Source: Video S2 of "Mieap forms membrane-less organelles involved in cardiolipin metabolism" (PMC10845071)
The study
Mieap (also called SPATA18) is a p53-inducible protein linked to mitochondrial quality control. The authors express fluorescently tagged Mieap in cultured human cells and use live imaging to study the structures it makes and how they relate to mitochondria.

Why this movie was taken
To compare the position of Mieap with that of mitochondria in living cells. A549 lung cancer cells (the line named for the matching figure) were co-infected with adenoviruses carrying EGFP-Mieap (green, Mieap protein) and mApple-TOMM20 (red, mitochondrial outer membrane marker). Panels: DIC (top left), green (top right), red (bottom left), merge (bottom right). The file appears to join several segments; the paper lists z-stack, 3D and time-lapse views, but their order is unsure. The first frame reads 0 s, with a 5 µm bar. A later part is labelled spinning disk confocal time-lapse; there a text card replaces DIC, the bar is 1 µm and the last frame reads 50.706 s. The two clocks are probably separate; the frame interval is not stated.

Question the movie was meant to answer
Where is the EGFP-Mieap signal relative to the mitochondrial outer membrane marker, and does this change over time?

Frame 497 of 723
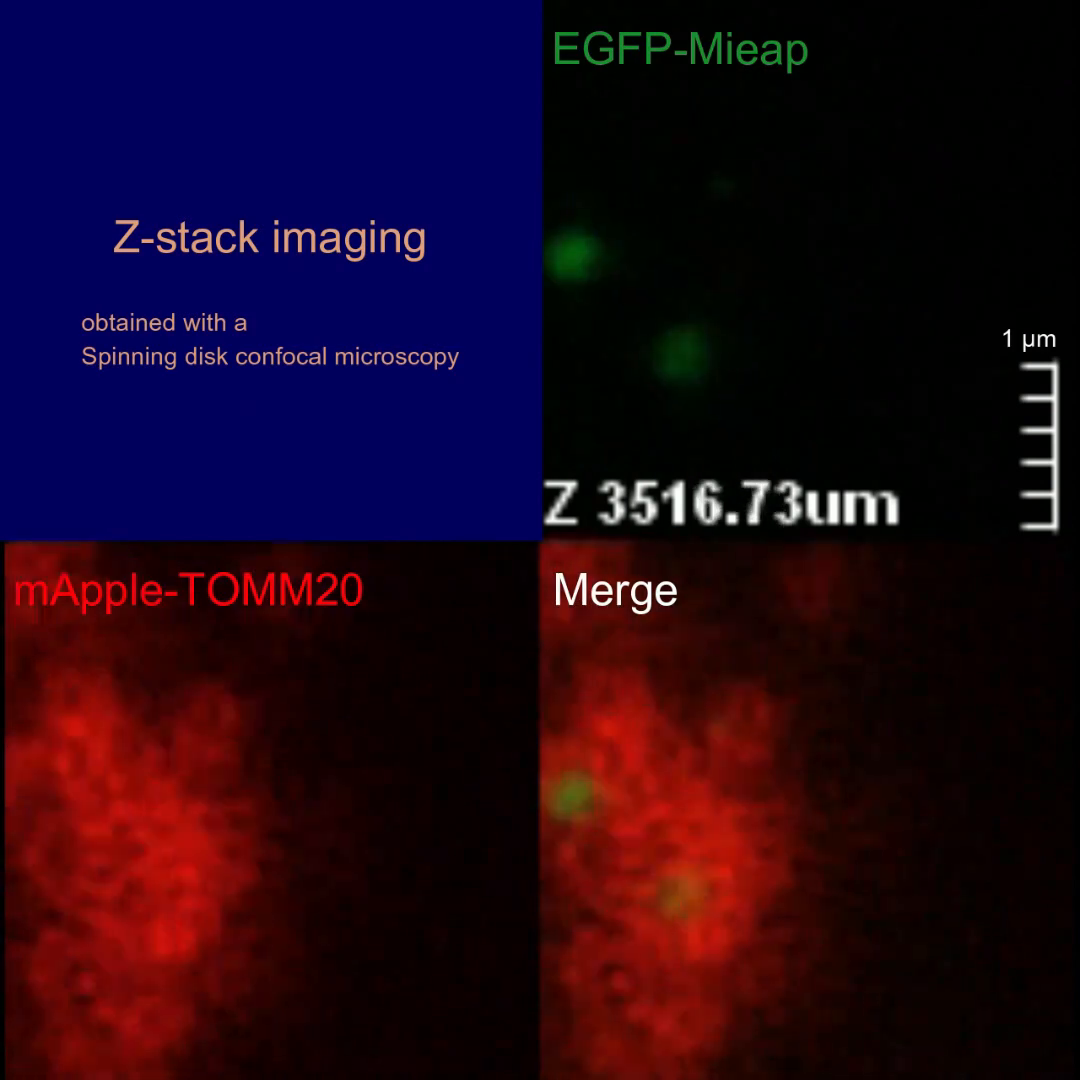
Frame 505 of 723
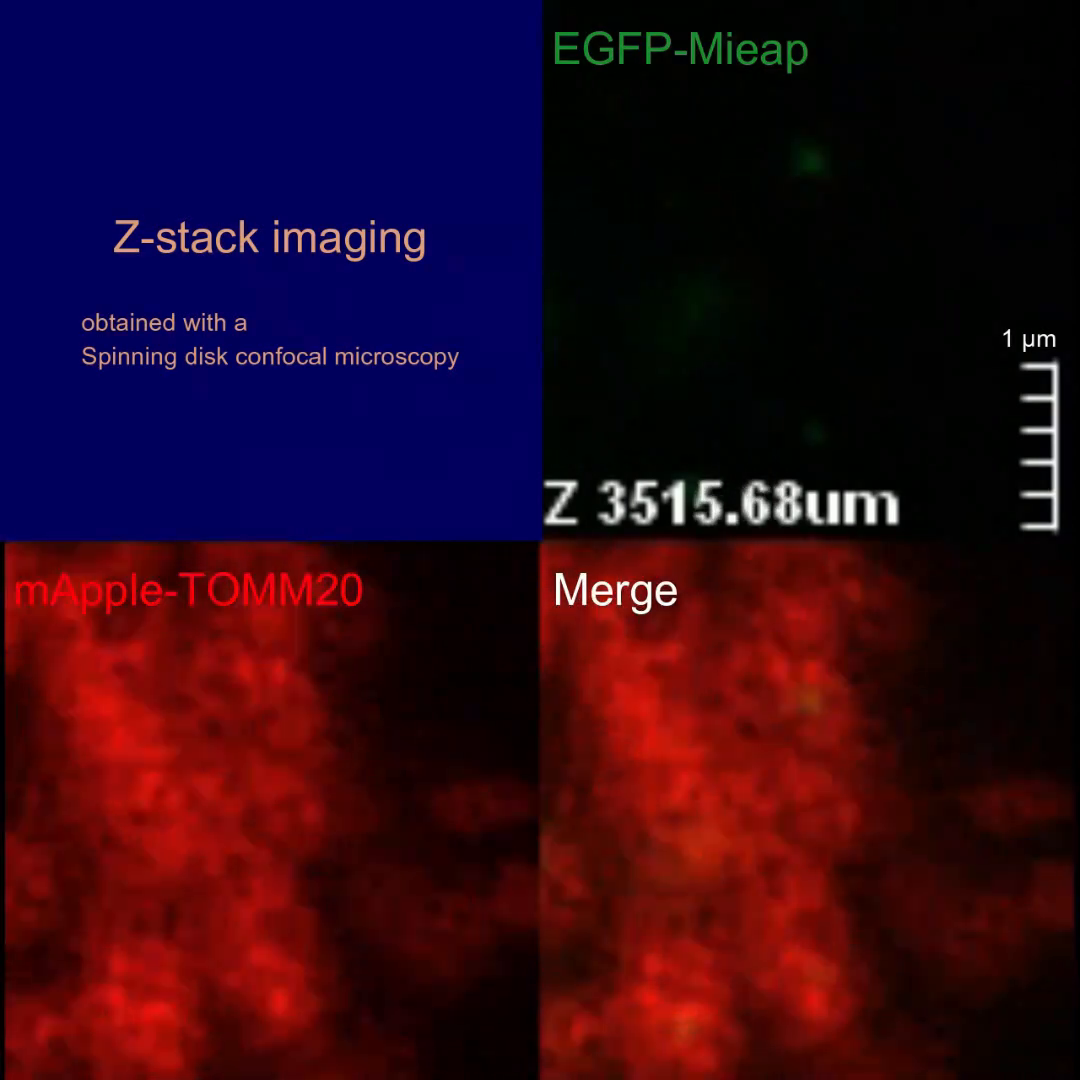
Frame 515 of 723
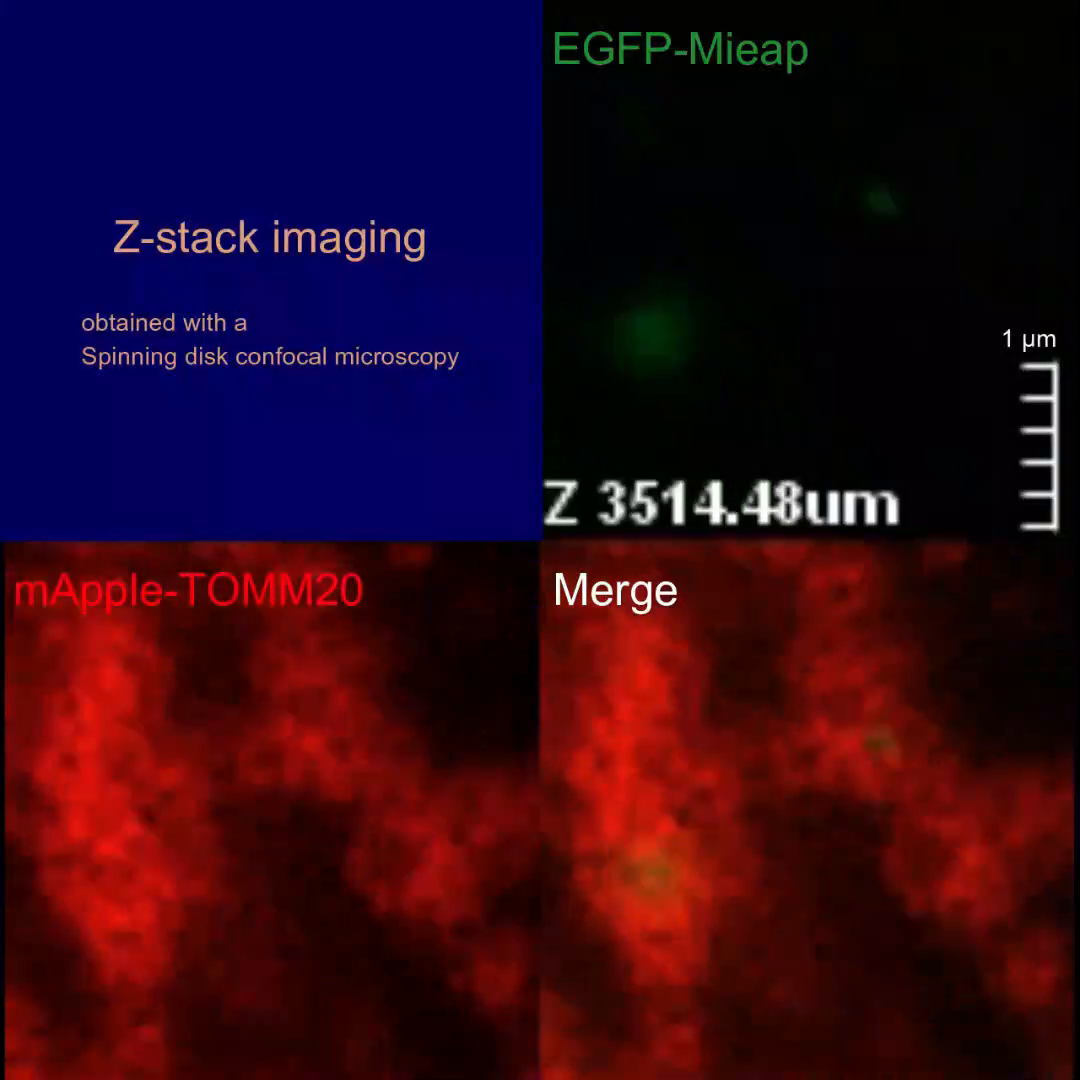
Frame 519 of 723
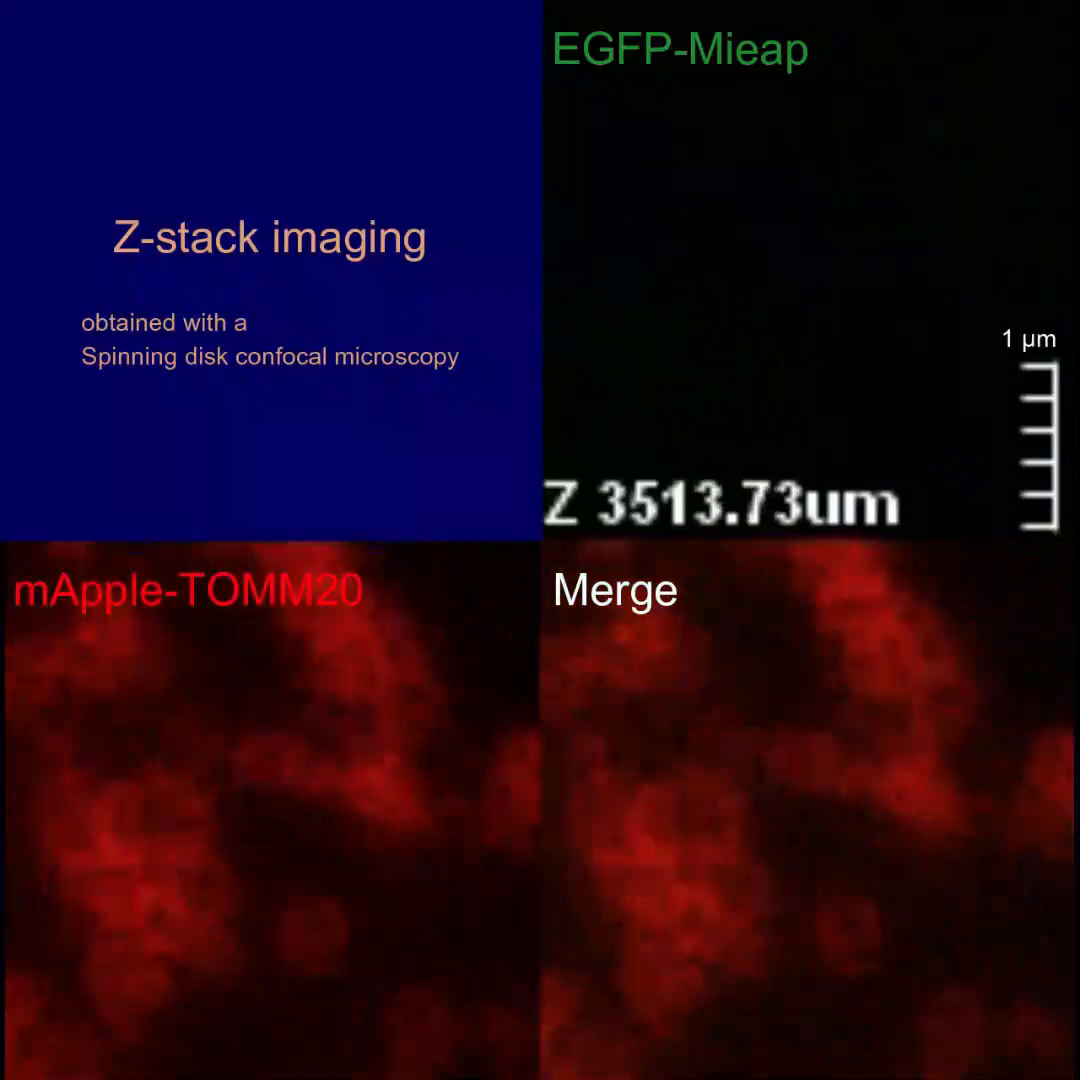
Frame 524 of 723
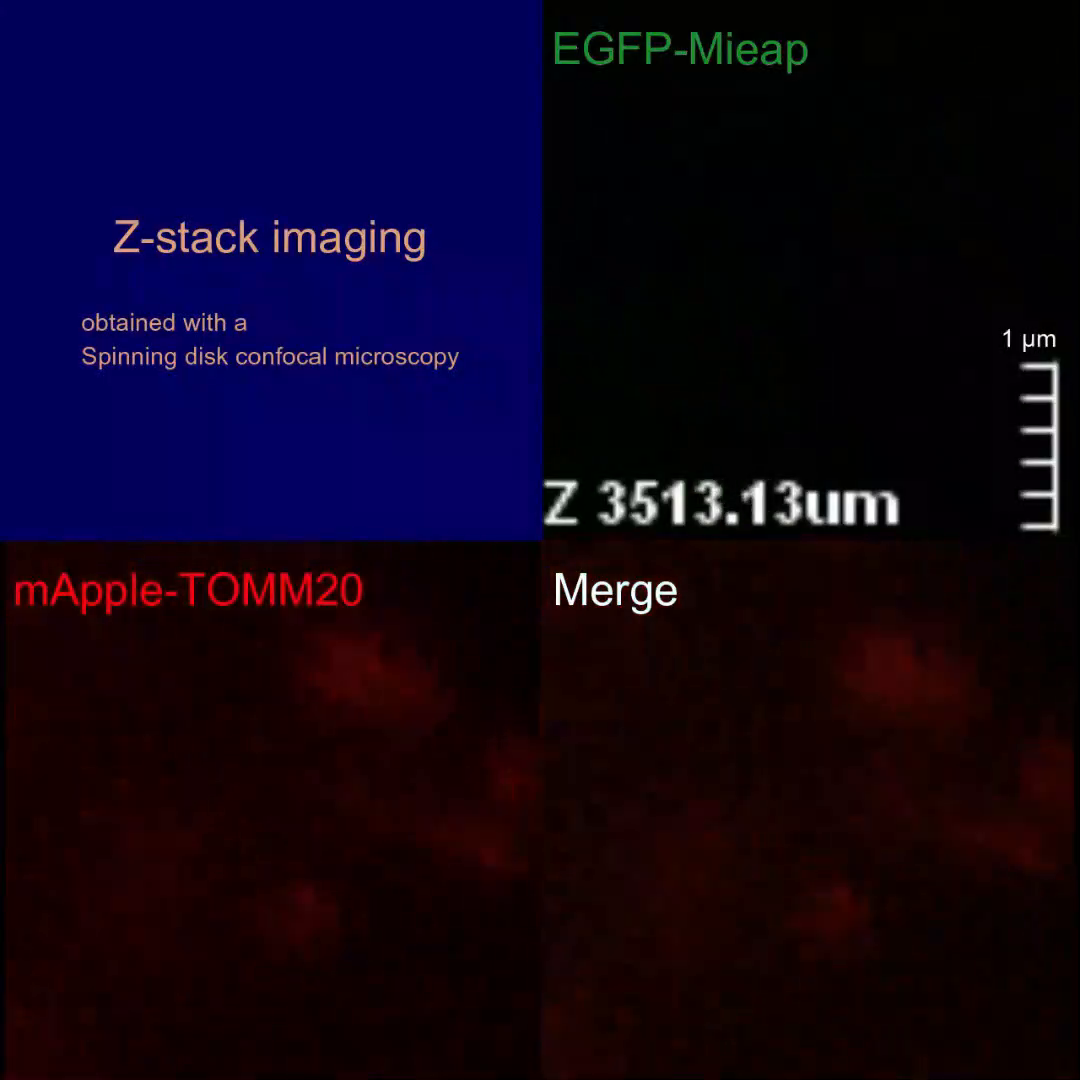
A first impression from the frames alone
Mieap body in a TOMM20-weak pocket with a complete in-plane rim and TOMM20 beneath it. Seen: the body is brightest near 3514.93 µm. TOMM20 borders it on all sides there and is somewhat weaker at its centre, and TOMM20 is strong directly below once Mieap has faded. Few other spots in the mesh have so complete a rim. Inference: this is what a deposit inside the outer membrane would look like. Packed neighbours could imitate it, so it is the best static candidate and not proof.

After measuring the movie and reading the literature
Mieap droplet sits in a TOMM20-weak pocket
One Mieap droplet about 0.37 µm wide lies in a shallow pocket of the mitochondrial outer-membrane signal, as the paper reports for its droplets, but a complete in-plane rim like this one was found around only a minority of the droplets we could score.

Mieap is thought to form droplets inside mitochondria. The first reader picked one droplet in the second close z-stack: TOMM20, on the outer membrane, rims it, is weaker at its centre and is strong beneath it.

What cannot be settled comes first. The compartment was not tested: no protease, split-GFP or electron microscopy exists for this droplet, and neighbouring membranes are not resolved.

The observation holds for this one droplet, in two kept slices. After correcting a 6-pixel panel offset, red-panel TOMM20 at its centre is 0.82-0.86 of the ring and all eight sectors are brighter; 0.5-4.5% of 200 matched positions are as hollow. TOMM20 lies above and below. The cap below is stronger than at any of 600 random points, but the cap above is matched by 28%. The dip is shallow and centring-sensitive, and a coarser ring found it ordinary (rank 0.23).

Is it typical? At their brightest slice, 37 of 50, 30 of 34 and 45 of 66 droplets in three z-stacks have centre below ring (two stacks are probably the same cell). Ranks beat shifted controls (0.17, 0.05, 0.25 against 0.60, 0.45, 0.50). Yet only 3, 8 and 14 of them have a complete rim, which supports the reader's remark that few do. Counter-results are substantial: in laser-scanning time-lapse only 2 of 33 and 2 of 10 dip, and among close-ups the two "magnification 1" droplets mostly sit on red signal (1.10-1.53 in 9 of 14 kept z frames, 1.09-1.53 in 7 of 7 time frames), while the "magnification 2" time-lapse droplet dips in 4 of 6. Blur, motion between colours or real differences could explain this; none was tested.

The inference that it lies inside a mitochondrion rests mainly on other evidence. In mmc8, wild-type droplets are veiled by inner-membrane TAMM41 (1-8% unveiled) and Δ275 is bare (96-99%); mmc9 agrees but depends on view. In 2011 Mieap resisted proteinase K and was seen in mitochondria by immunogold, in HCT116. I put location inside a mitochondrion at 75%, a gap between mitochondria at 18%, chance at 7%.

This is not new. The paper states that TOMM20 "entirely surrounded" the droplets, citing this movie, and Figure 1A,B plots the dip; Figure S6 shows it for large droplets. What remains is a control statistic and the caution that complete rims are the minority in these pixels.

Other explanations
1. Droplet outside the outer membrane in a gap between packed mitochondria: about 18%. For: dense mesh, barely resolved body, most other droplets lack a full rim, the two close-up 1 droplets sit on red signal and not in a pocket. Against: cap below, protease protection in HCT116, Δ275 contrast in HeLa and A549.
2. Chance hole plus selection: about 7%. For: chosen for its look, shallow, centring-sensitive, cap above ordinary (27.8%). Against: 0.5-5% ranks in-plane, 0% for the cap below, population dip in z-stacks.
3. Display artefact as whole cause: excluded; the hole persists in the red-only panel although the merge exaggerates it. Green bleed-through would raise red there (inference).
4. Why time-lapse droplets lack a pocket: blur, small size, motion between colours, or a real difference. Untested.

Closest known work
PMC10845071 (source, opened by passages): same arrangement in the same movie, two line scans; differs only in having no random-position control or rim count. PMC3022026 (opened by passages): immunogold and proteinase K protection place Mieap within mitochondria in irradiated HCT116; not live, not droplets in TOMM20. PMC3022033, PMC3266916: abstracts in search only, not opened. Left as new: only the control statistic and the counts of incomplete rims, not a new biological finding.

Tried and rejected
A check alignment (wrong-way 6 px) replaced by a check. Merge-panel red rejected. A check ranks on close-ups too coarse, reported as a counter-result. FV3000 zoomed time-lapse ranks (0.82) not used for or against because the shifted control was also 0.78. SpinSR whole time-lapse inconclusive (rank 0.28, p=0.24). mmc9 is weak: unveiled fraction changes with view and the probe enters droplets. Even-numbered frames were not available, so some z planes are missing.

